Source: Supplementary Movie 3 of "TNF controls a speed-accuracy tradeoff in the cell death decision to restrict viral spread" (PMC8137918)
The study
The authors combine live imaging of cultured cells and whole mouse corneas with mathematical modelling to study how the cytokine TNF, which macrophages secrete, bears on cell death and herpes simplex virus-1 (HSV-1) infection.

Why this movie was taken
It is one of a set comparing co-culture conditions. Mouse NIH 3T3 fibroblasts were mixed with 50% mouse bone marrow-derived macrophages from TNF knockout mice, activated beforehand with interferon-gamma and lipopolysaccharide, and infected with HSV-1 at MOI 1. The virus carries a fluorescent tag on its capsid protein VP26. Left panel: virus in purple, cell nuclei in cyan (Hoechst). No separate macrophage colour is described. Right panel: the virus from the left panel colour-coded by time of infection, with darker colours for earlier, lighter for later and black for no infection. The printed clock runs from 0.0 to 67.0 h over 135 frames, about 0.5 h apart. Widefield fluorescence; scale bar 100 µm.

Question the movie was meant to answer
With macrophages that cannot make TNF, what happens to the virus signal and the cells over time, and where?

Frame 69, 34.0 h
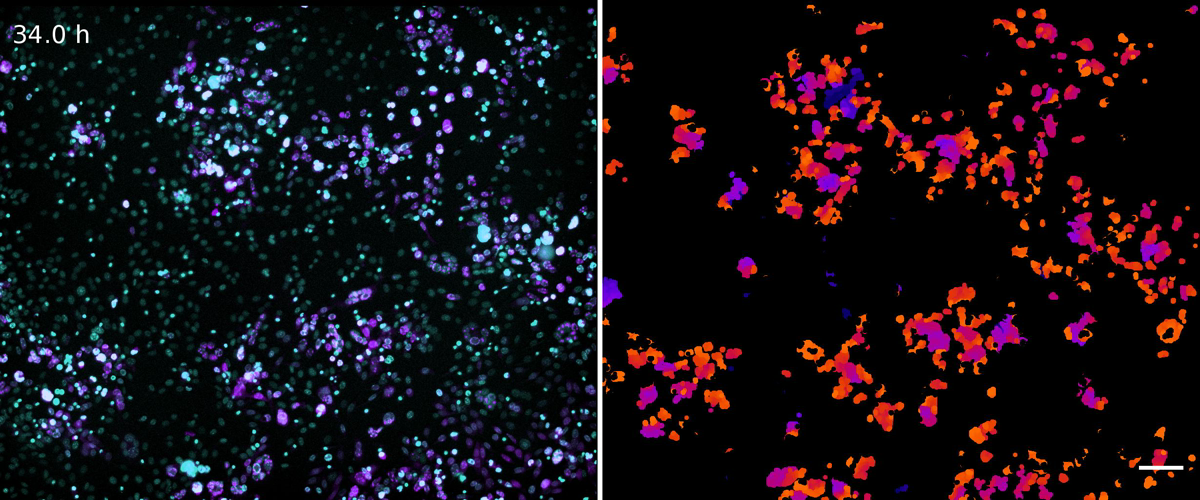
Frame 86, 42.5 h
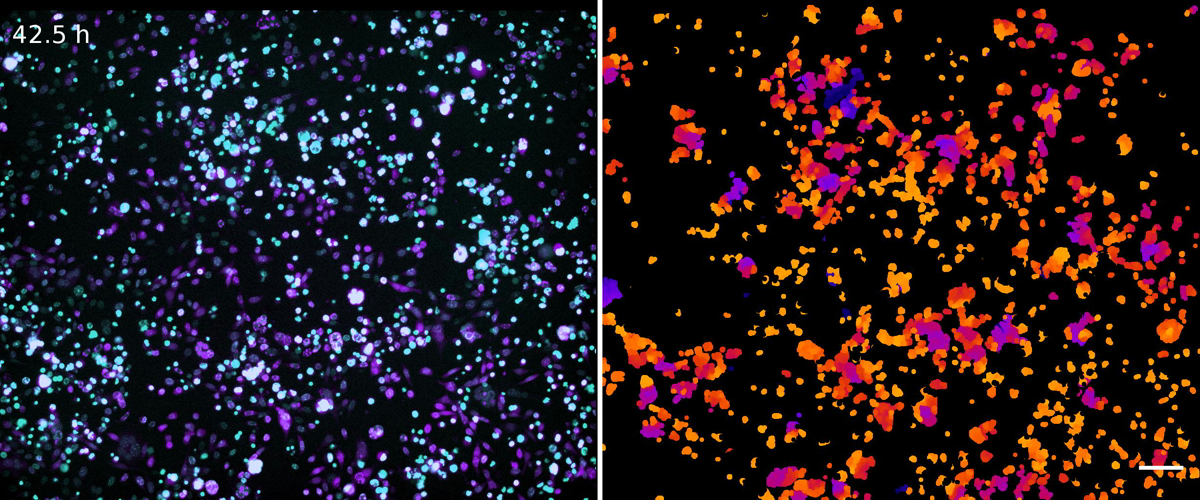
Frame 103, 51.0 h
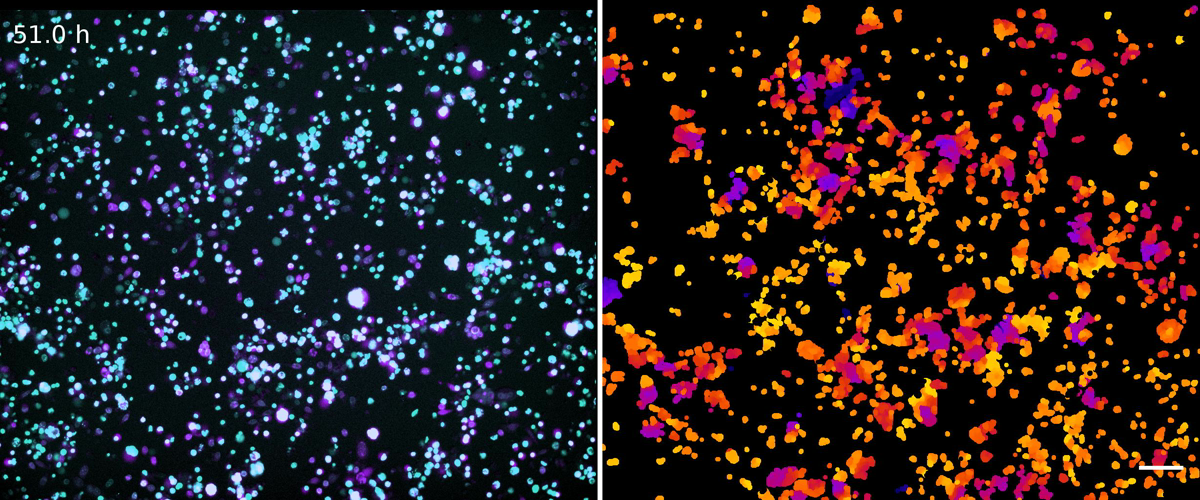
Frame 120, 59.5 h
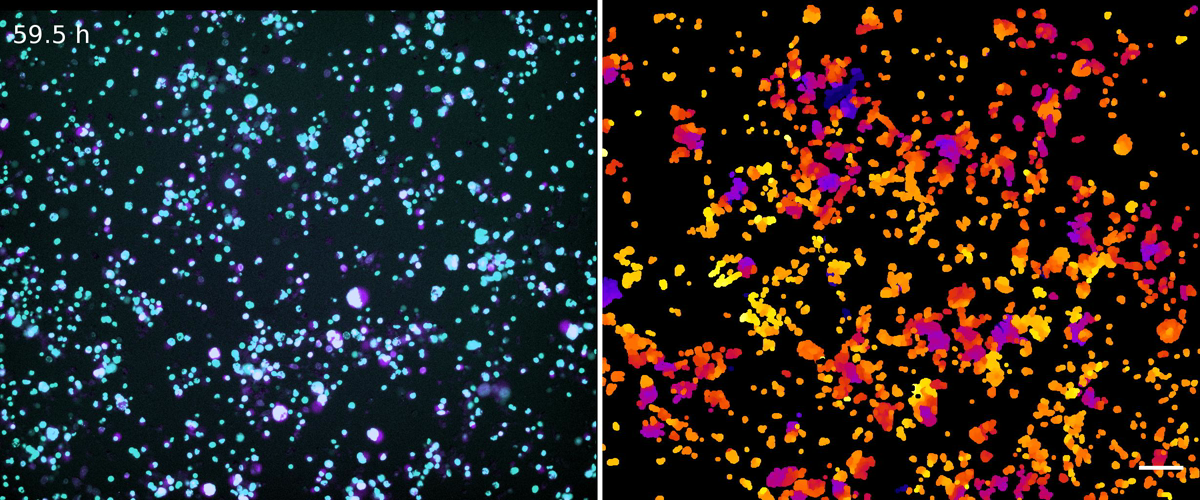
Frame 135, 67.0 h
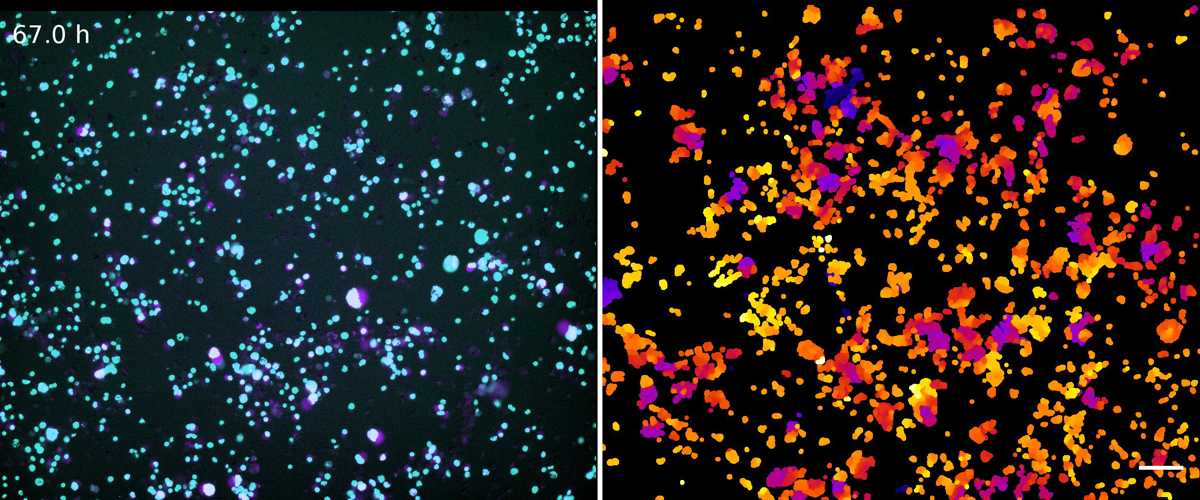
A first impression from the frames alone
Many cells become compact and Hoechst-bright where little VP26 is ever recorded. Seen: the upper-left region stays the least marked part of the infection map to 67 h, yet the nuclear field there also thins to compact Hoechst-bright bodies and no dense layer of dim oval nuclei survives. The final map covers only about 27% of the field, although damage is nearly total. Inference: some cells may die without reaching late capsid expression (abortive infection, bystander death or macrophage-mediated killing), so death may not need TNF. Alternatives are surviving macrophages with compact nuclei, migration of bodies, or VP26 below threshold.

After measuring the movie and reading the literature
Infection map misses virus in dying cells
Of 57 cells followed as their nuclei condensed along the apparently virus-poor left edge, about 38 had visible virus although only about 19 touched the infection map; about 17 showed neither, and the movie cannot say whether those are virus-free deaths or tracking mix-ups with macrophages.

No macrophage marker, death dye or early viral reporter is in this movie, so why any VP26-negative nucleus condenses cannot be tested. What can be tested is whether the map tells the truth about virus.

The geography is real. Upper-left tiles end 13-24% painted against up to 53% mid-field, though the far upper-right is emptier. In the left region dim oval nuclei fall from 209 to 14 as bright compact ones rise from 88 to 193. About 27% total coverage is not evidence of missing infection, since fibroblasts alone end at 27.8%.

The map under-reports virus. After colour separation, uninfected-looking dim nuclei stay below about 9 units in 99.9% of cases until late, while the map marks nuclei reliably only above about 80. At 43.5-50 h, 64-71% of the remaining dim nuclei in the left region were VP26-positive and 21-33% mapped; the purple is visible in raw frames. Of 57 condensations along the left edge, about 38 were VP26-positive and 19 touched the map. Many compact bright nuclei were there at time zero, probably macrophages.

But the threshold is not the whole answer. Among map-negative condensations, VP26 was present in 21 of 38 in the left strip and 16 of 25 in smooth tracks, yet only 8 of 17 in the upper-left box. Left-region events were also less often VP26-positive than elsewhere (67-72% against 87%).

The VP26-negative remainder numbers 11 of 59 late events here, 16 of 58 with naive macrophages and 0 of 52 without macrophages in the same region, although the macrophage-free field as a whole has about 5%. Trackers can jump from a fibroblast to a bright macrophage. The quiet half of Movie 1 gives 5.7 such events per 1000 cell-hours against 26 here; denser bright nuclei could account for most of that gap, but less well for smooth tracks (1.4 against 19). I cannot tell swaps from a small macrophage-dependent death without TNF.

Infected fibroblasts may also condense sooner with knockout macrophages (15.5 h against 23.5 h alone; naive 22 h overlaps the control), one field each.

The paper plots 'dead uninfected' cells, very low without TNF, for fibroblasts given TNF but not for these co-cultures; its Supplementary Information was not available. Abortive HSV-1 infection is known. The authors' unshown macrophage tracker and Sytox channels would settle the remainder. As written, the finding is in good part a mapping artefact with an unresolved residue.

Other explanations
1. Track swaps from a dim fibroblast to a bright macrophage as main source of the VP26-negative events: about 50%. For: 0 of 52 in the macrophage-free region late. The quiet half of Movie 1 gives 61 events, 5.7 per 1000 dim-cell hours; bright nuclei are about 3-4 times denser in the main left region (my estimate from a check counts and region areas), which would scale this to about 21, near the observed 26. Against: smooth-track events do not scale so well: 6 in 308 h (19 per 1000 h) against 15 in 10,710 h (1.4); Movie 1 itself may contain true TNF deaths.
2. True VP26-negative fibroblast death needing macrophages but not their TNF: about 25%. For: late rates 26 (8 events, knockout) and 40 (12 events, naive, of which 4 smooth) per 1000 h, 0 without macrophages. Against: only 95.5 control hours in that window; naive cells still carry the TNF gene; one field per condition; VP26-negative events do occur without macrophages (about 5% of 263).
3. Hidden VP26 under bright Hoechst and rising background (0 to 7 units): not excluded, and would enlarge the display explanation.
4. Living macrophages counted as dead: likely for some bodies, fraction unknown.
5. Drift or focus: unlikely to create purple in dim nuclei.

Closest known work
PMC8137918 (source, opened): VP26-negative 'false positive' death is its central idea, driven by TNF; left open is whether it occurs with TNF-knockout macrophages. PMC6570482 (opened at passages): nearest outside paper; HSV-1-exposed single cells vary greatly and some are abortively infected; human fibroblasts, sequencing at 5 h plus live imaging, no macrophages in the passages read. PMC12153267 (not opened, abstract only): variable late protein and yield. What is left as new is only an unproven count of VP26-negative condensations in macrophage co-culture.

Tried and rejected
The first segmentation run and one tracking run returned nothing and were redone. Raw lag suggested a twofold speed-up with macrophages (7 against 13.5 h; 7 against 15 h), but co-culture tracks are shorter; with censoring it is 15.5 and 22 against 23.5 h, so twofold is not claimed. My first reading, that nearly all the mismatch is display, was narrowed because only 8 of 17 map-negative events in the upper-left box were VP26+. Searches on TNF-independent macrophage killing and death before reporter signal found nothing closer.

